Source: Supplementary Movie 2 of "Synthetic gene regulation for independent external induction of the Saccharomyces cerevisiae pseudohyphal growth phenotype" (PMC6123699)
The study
The authors build synthetic gene circuits in laboratory Saccharomyces cerevisiae so that chemicals added to rich medium turn on PHD1(S92F) and FLO8, two regulators of growth form. They film how the cells grow, and test the effect of deleting genes involved in choosing the bud site.

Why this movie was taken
It shows strain YGPH002-bud9KO, a haploid bud4-knockout strain carrying the galactose-based circuit, with BUD9 also deleted. Its companion movie shows the BUD8 deletion. Cells grow on a 1.2% agarose pad of synthetic complete 2% galactose medium with both inducers, ATc (400 ng/ml, for FLO8) and IPTG (1 mM, for PHD1). Single panel, brightfield with a 20× objective and Phase 1 filter; no fluorescent marker, so grey levels show only cell outlines and optical contrast. One image every 10 min, growth for 18 h (109 frames). No clock or scale bar is visible in the frames seen.

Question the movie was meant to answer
With the circuit induced and BUD9 absent, what shapes do the cells take, where do new buds appear, and how are the growing colonies arranged?

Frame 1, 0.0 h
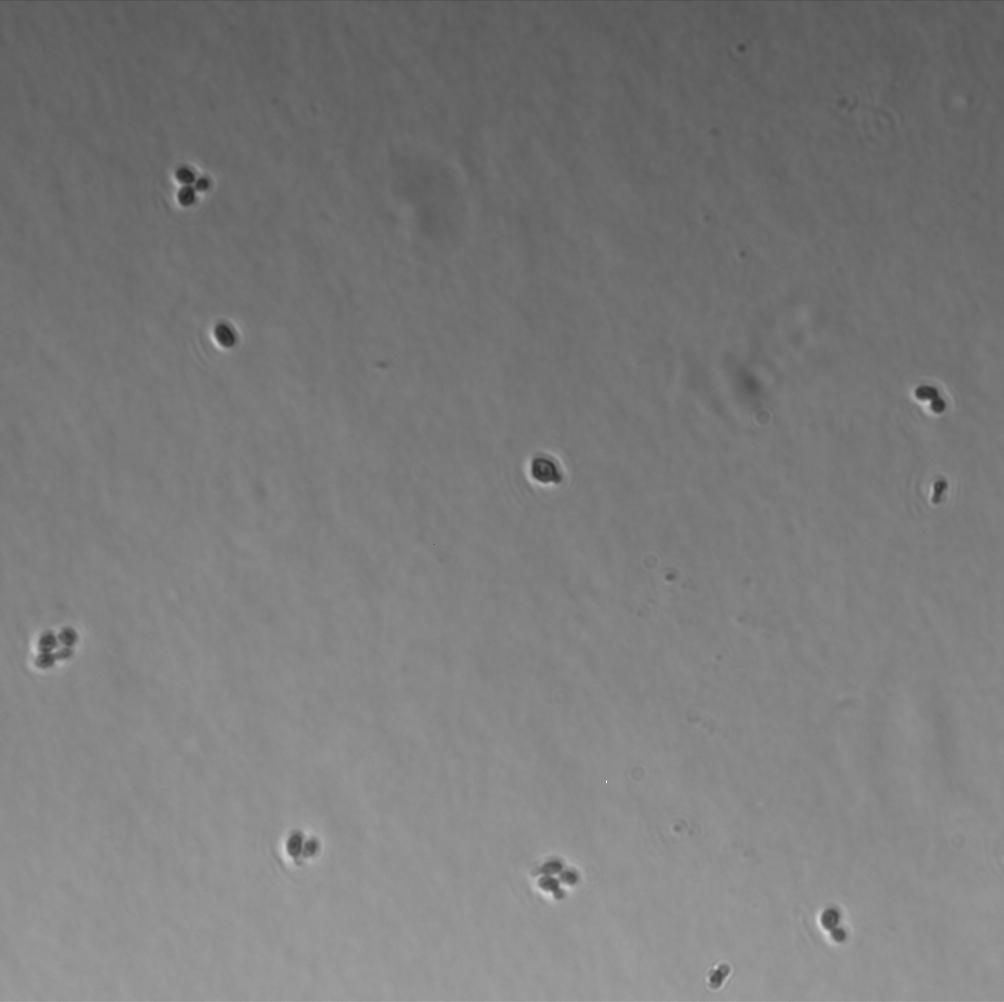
Haploid budding yeast grow by polarising the GTPase Cdc42 at one cortical site, chosen by landmark proteins acting through the Rsr1 GTPase module. Haploids normally bud axially, beside the previous division site, but this needs Bud4. Without it, cells generally fall back on bipolar landmarks: Bud8 marks the distal pole, opposite the birth scar, and Bud9 the proximal pole at the birth end. Removing BUD9 therefore tests whether budding becomes biased to the distal pole, which could send growth outward in chains. The circuit adds a second push: in galactose, ATc and IPTG switch on FLO8 and PHD1(S92F). In other work, these regulators promote filamentous growth, with longer cells, distal budding and Flo11-mediated adhesion. Common laboratory strains lack functional Flo8.

The founders still look yeast-like. About ten well-separated singles, budded pairs and small groups of roughly three to five lobes carry round to oval bodies, with no long cells or chains. Smaller lobes on several founders, including the lower group in the close-up, are probably buds, so some cells appear to be already cycling. The groups may be undetached mothers and daughters or cells stuck together; one frame cannot tell, nor can it reveal birth poles or how far induction has progressed.

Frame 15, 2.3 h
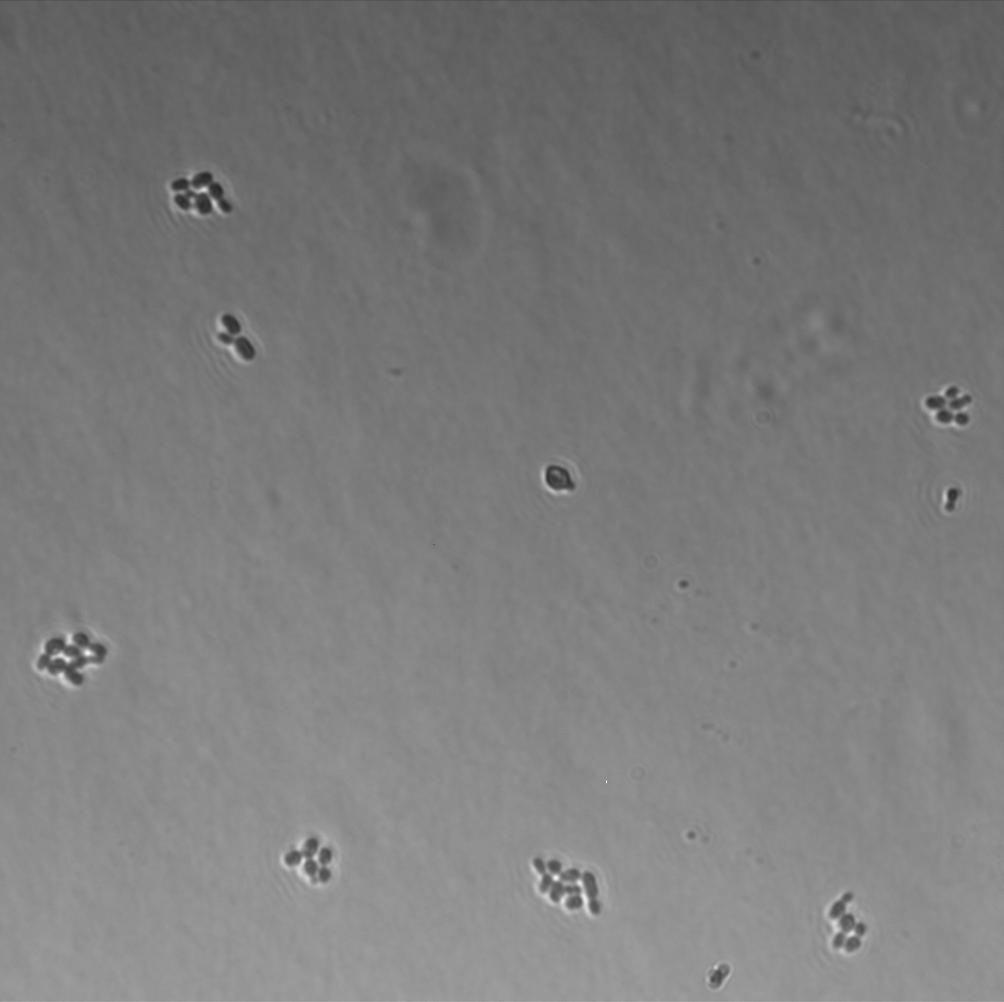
The growing founders have passed through one to two rounds of budding on galactose: groups of two to five lobes now have about six to twelve, including buds. The isolated oval cell gives the clearest lineage. It pushes out a bud from one end by 0.8 h, which enlarges into an ovoid, nearly mother-sized cell by 2.3 h, while a second, smaller bud appears beside their junction. That bud probably belongs to the mother, which would be reusing the pole that made her first daughter, as persistent Bud8 guidance could allow. A daughter budding near her birth end would instead argue against strict distal budding, and the attachment is not resolved.

Cells are mostly oval, some slightly longer, and progeny stay together in small clusters. That could reflect incomplete separation or adhesion; strong filamentous elongation is not evident. The angular central body and two small bilobed bodies did not grow, so counting them as cycling founders would be wrong; they are probably arrested or dead.

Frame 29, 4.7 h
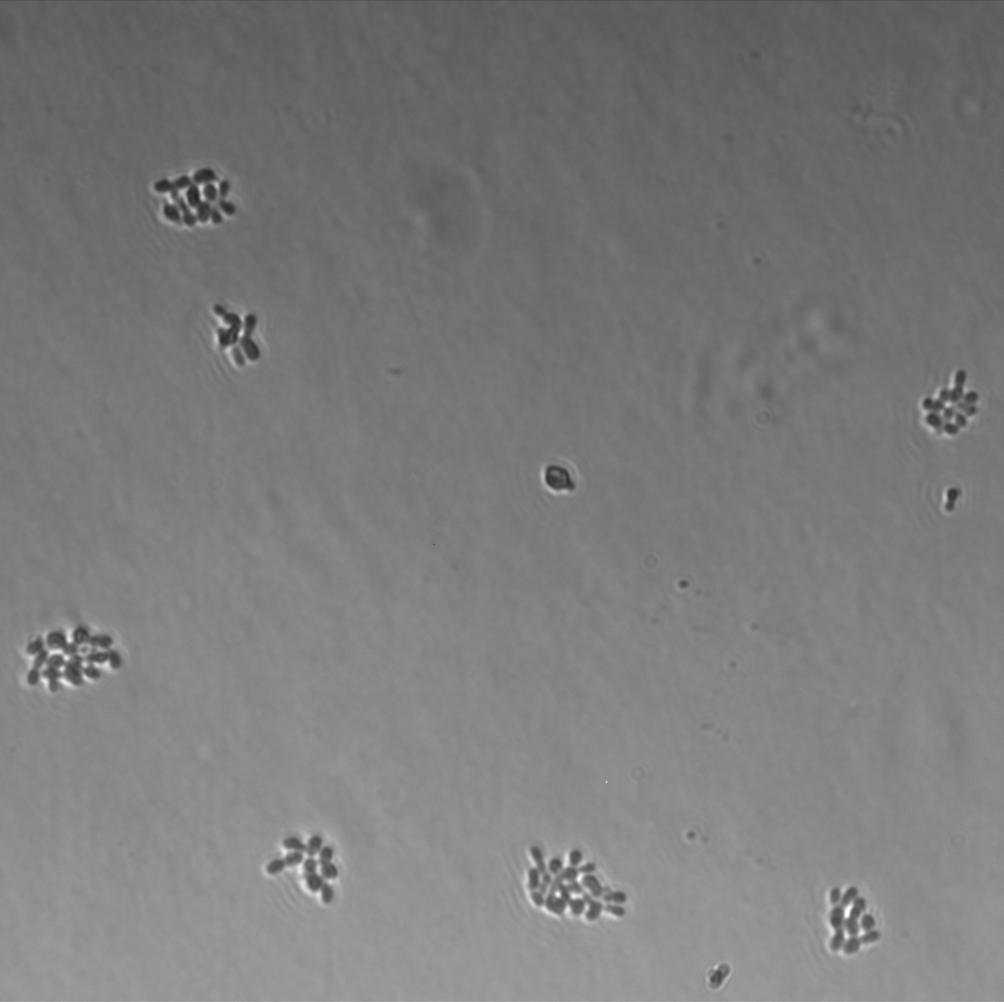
The colonies complete roughly another round of budding, and cells followed from their own birth now show which ends bud. In the small lower-left group, a daughter that emerged at about 1.5 h makes a bud by 3.2 h at the end opposite her mother, and it becomes a short outward branch. That is distal budding with the birth end known, as expected when Bud8 acts without Bud9, although crowding also favours growth into free space. The isolated founder puts out another bud at about 3.3 h from the same end that made her first daughter, now on the other flank of the junction. She therefore reuses one pole, which fits the persistent bipolar landmarks known from other work [PMC3764181]. Her family has about six or seven lobes, including an outward bud on its upper side by 4.5 h. One newer cell lies back alongside her; its parent is unresolved, so a proximal bud somewhere in the family is not excluded.

Most clusters reach about ten to twenty lobes with slender cells at their edges. The larger neighbouring colony sends out one projection by 3.5 h and a second beside it by 3.8 h. The longer new cells may reflect early FLO8/PHD1 action, perhaps through prolonged apical growth; elongation is still modest and uneven.

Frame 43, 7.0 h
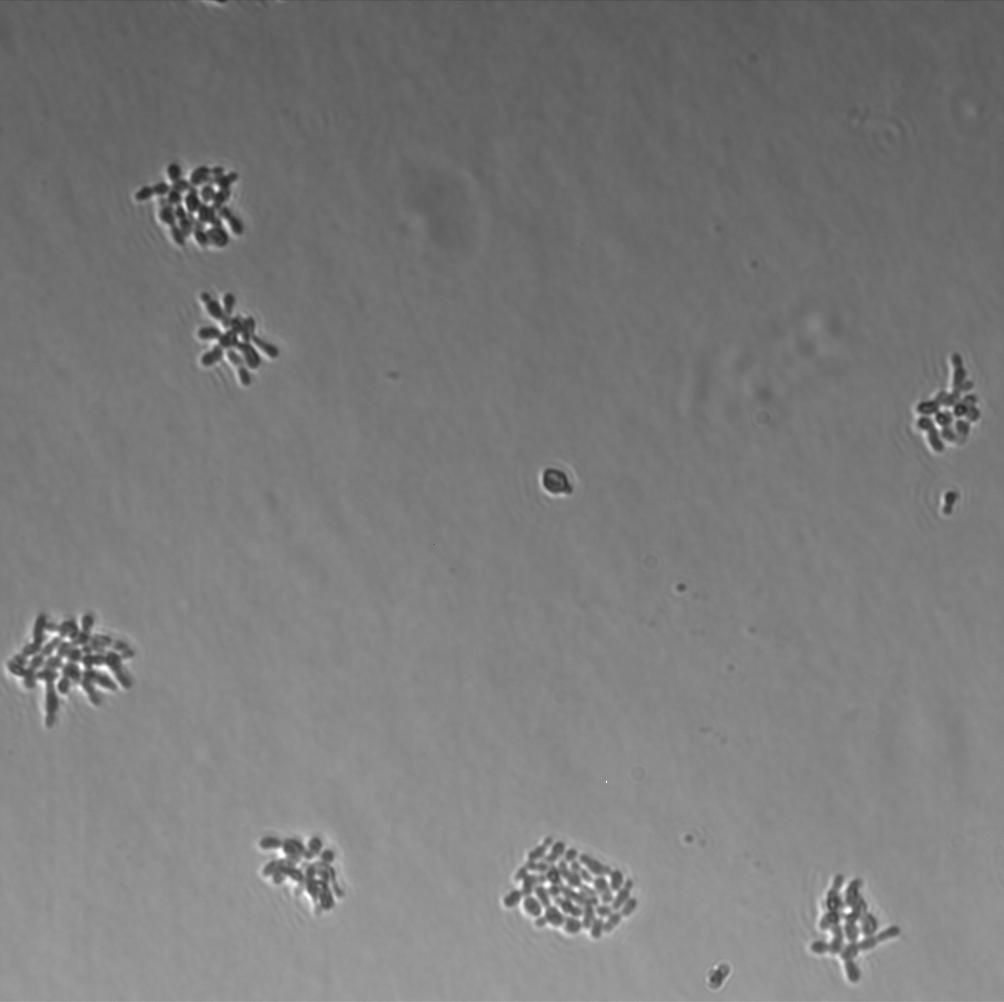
The yeast are now making branches that continue outward. At the lower-right colony, a side projection already present gains a narrow tip from about 5.0 h, and further buds emerge below it by 5.3 h and on the opposite side by 5.8 h; all lengthen into arms of slender cells. The right-edge colony's projection gains a further tip lobe by 6.5-7.0 h, with another lobe beside a junction lower down. New growth at the tip and near an older junction is what repeated Bud8-guided distal budding would give: daughters extend the arm while mothers reuse the same pole. Birth scars are invisible, and free space also favours outward growth. The isolated founder's family has become a star of short radiating arms.

Many arm cells are longer than the founders, probably because FLO8 and PHD1(S92F) prolong apical growth. The response is uneven: the large bottom colony gains many cells but remains a compact raft of ovals, its paired projections absorbed into the edge, so those were not lasting branches. Its lower-left neighbour spreads little and its cells overlap, perhaps stacking. Circuit output or adhesion may differ between lineages.

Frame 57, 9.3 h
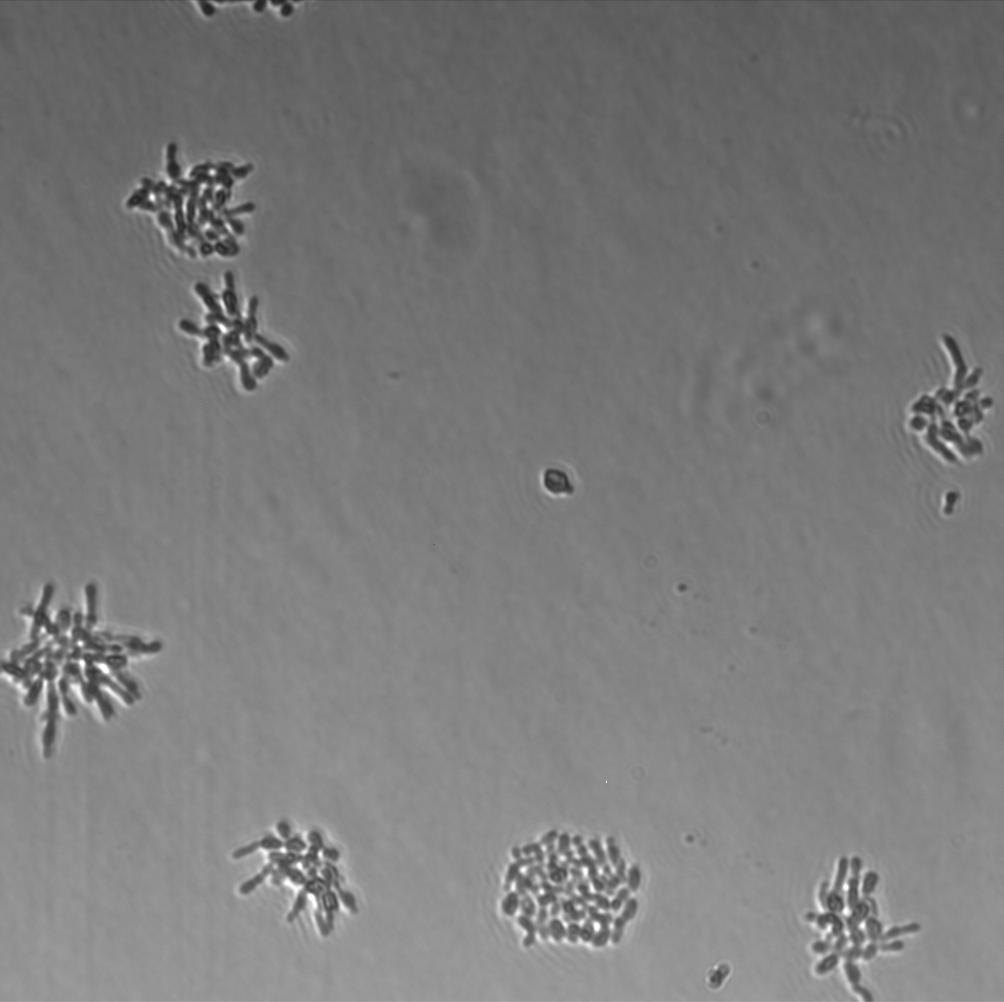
The colonies are shifting from short branches to radial filaments, as outer cells extend and bud at their outward ends. In the left-edge colony, spokes lengthen steadily on several sides. At the right-edge colony the leading cell grows into a long, nearly unconstricted rod, consistent with FLO8 and PHD1(S92F) prolonging Cdc42-directed apical growth before the switch to swelling. The lower-right colony shows how a fork forms: a bud appears at the joint of its side arm at about 7.7 h and, while that bud is still growing, the outer cell starts its own bud at the tip by 8.3 h. A yeast cell normally carries one bud at a time, so the joint bud most likely belongs to the inner cell, reusing the distal pole that made the outer one. Both buds lengthen into a pair of arms, and the colony's lower arm gains another slender segment.

The lower-left colony, which I had called poorly spreading, was delayed: it sends out slender arms from about 7.5-8 h. The large bottom colony adds cells but stays a rounded raft of ovals despite open agar around it. Free space alone therefore does not produce filaments; its cells probably have weaker circuit output or separate more readily.

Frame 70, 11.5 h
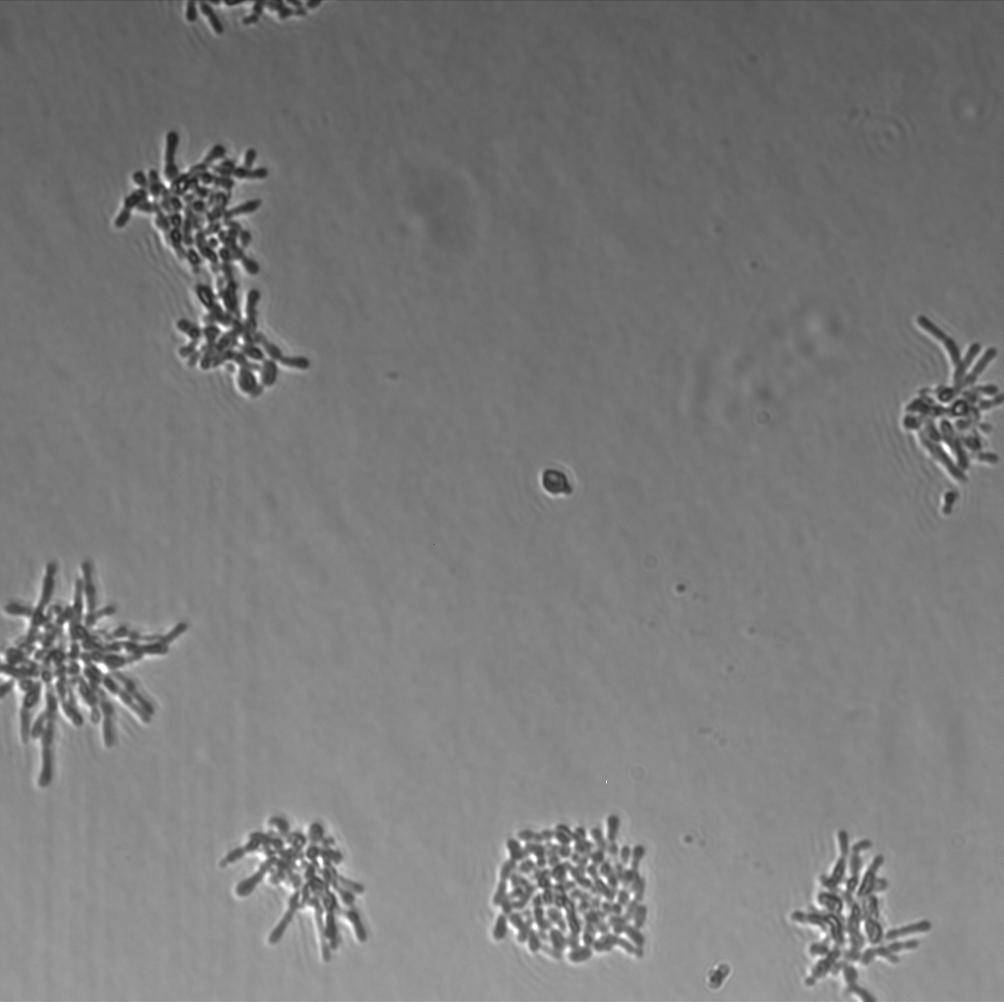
The filaments are now both extending and branching. In the left-edge colony, the outer spoke cells advance by about one cell length in two hours. The spoke facing open agar puts out an angled tip cell from about 10 h, while side cells appear along the upper and lower spokes by 10.8 h. At the right-edge colony, the leading rod continues as a longer, bent arm, and two slender cells rise beside its base to form a fan. Tip extension plus slender cells near older junctions is what distal budding would give if mothers keep reusing a Bud8-marked pole, though some side cells could come from proximal or random sites.

The two upper-left colonies grow into contact from about 10 h; their contact need not mean adhesion.

The bottom raft still packs mostly short ovals, but a few slender cells now project from its upper and side edges. Its response therefore looks weak or late rather than absent, which softens my earlier contrast. Slow accumulation of FLO8 and PHD1(S92F) in this lineage is one possible cause.

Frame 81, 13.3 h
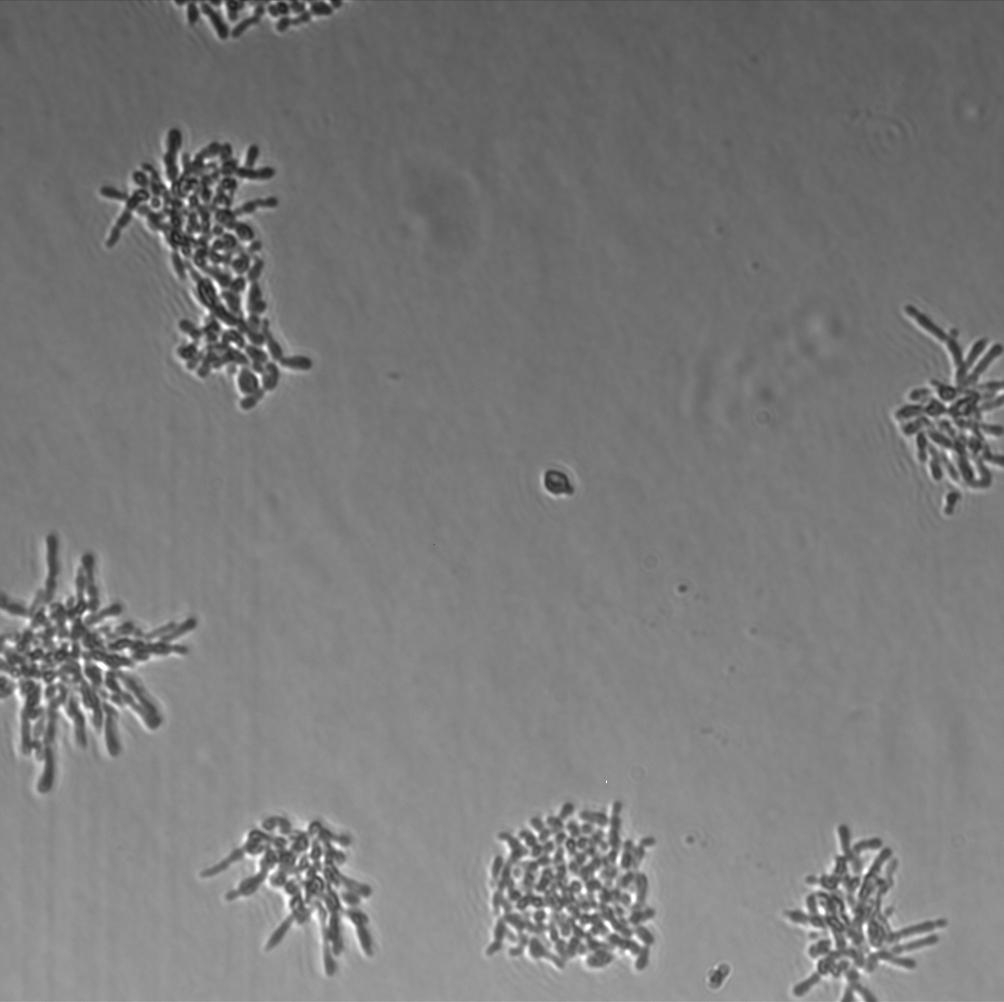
Filament tips keep cycling, and new cells keep forming at the joints behind them. The clearest tip event is in the lower-left colony, where a blunt, swollen tip cell pushes out a narrow bud from its outward end by about 13 h, while the arm above it lengthens. Budding opposite the attached end is what Bud8 guidance predicts without Bud9.

At the right-edge colony, the long arm starts two buds almost together at about 12.8 h. One narrows out of the outer cell's far end and extends the arm; the other is a small lobe at the joint between the arm's two long cells. The outer cell is already occupied with its tip bud, and yeast normally carry one bud at a time, so the joint bud is most likely the inner cell's, made again at its distal pole. A birth-end bud from the outer cell becomes unlikely. In the left-edge colony, a side branch grows beside the open-agar spoke to make a two-tipped fork; the upper spoke lengthens clearly, the lowest barely, so tips are not synchronous.

The upper-left colonies now fill their contact zone, where crowding probably redirects cells. The bottom raft gains cells and a few slender edge cells but stays mostly oval, supporting a weak or late response.

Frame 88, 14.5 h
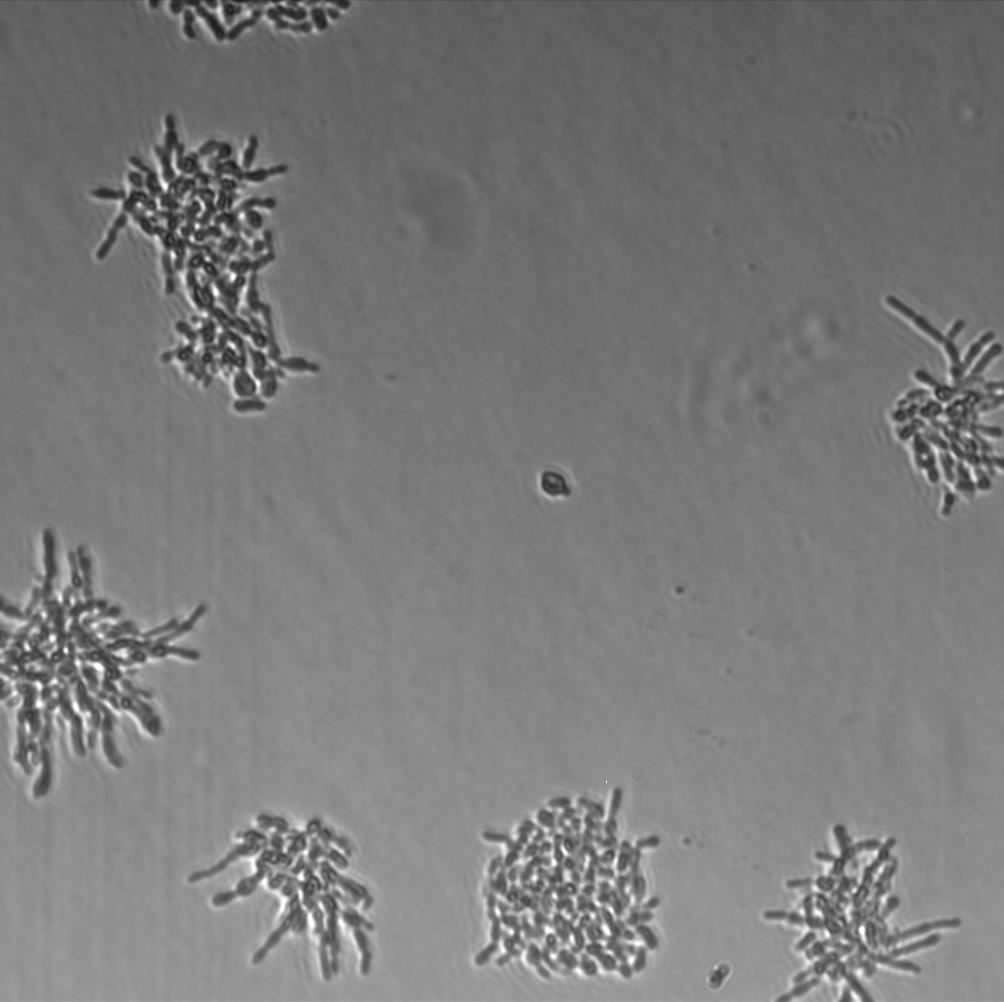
The filament tips keep growing outward. At the right-edge colony, the two buds begun about 1.7 h earlier lengthen side by side: the outer cell's tip bud becomes a long rod that carries the arm forward, and the joint bud becomes a slender branch angled outward, forming a fork. Their growth in parallel is best explained by two mothers, with the inner cell reusing its distal pole, as Bud8 guidance without Bud9 would allow. The branch's outward angle fits the same reading, although the neck itself is not resolved.

In the lower-left colony, the bud on the swollen tip cell has lengthened into a narrow rod, consistent with sustained apical growth. The left-edge fork's two tips diverge as both extend, and an upper spoke now ends in two slender cells, while its lowest spoke hardly advances.

The bottom raft's slender projections lengthen at the top and new ones emerge at the upper left, but its interior stays oval. Elongation at its margin could reflect late circuit output or simply room to extend.

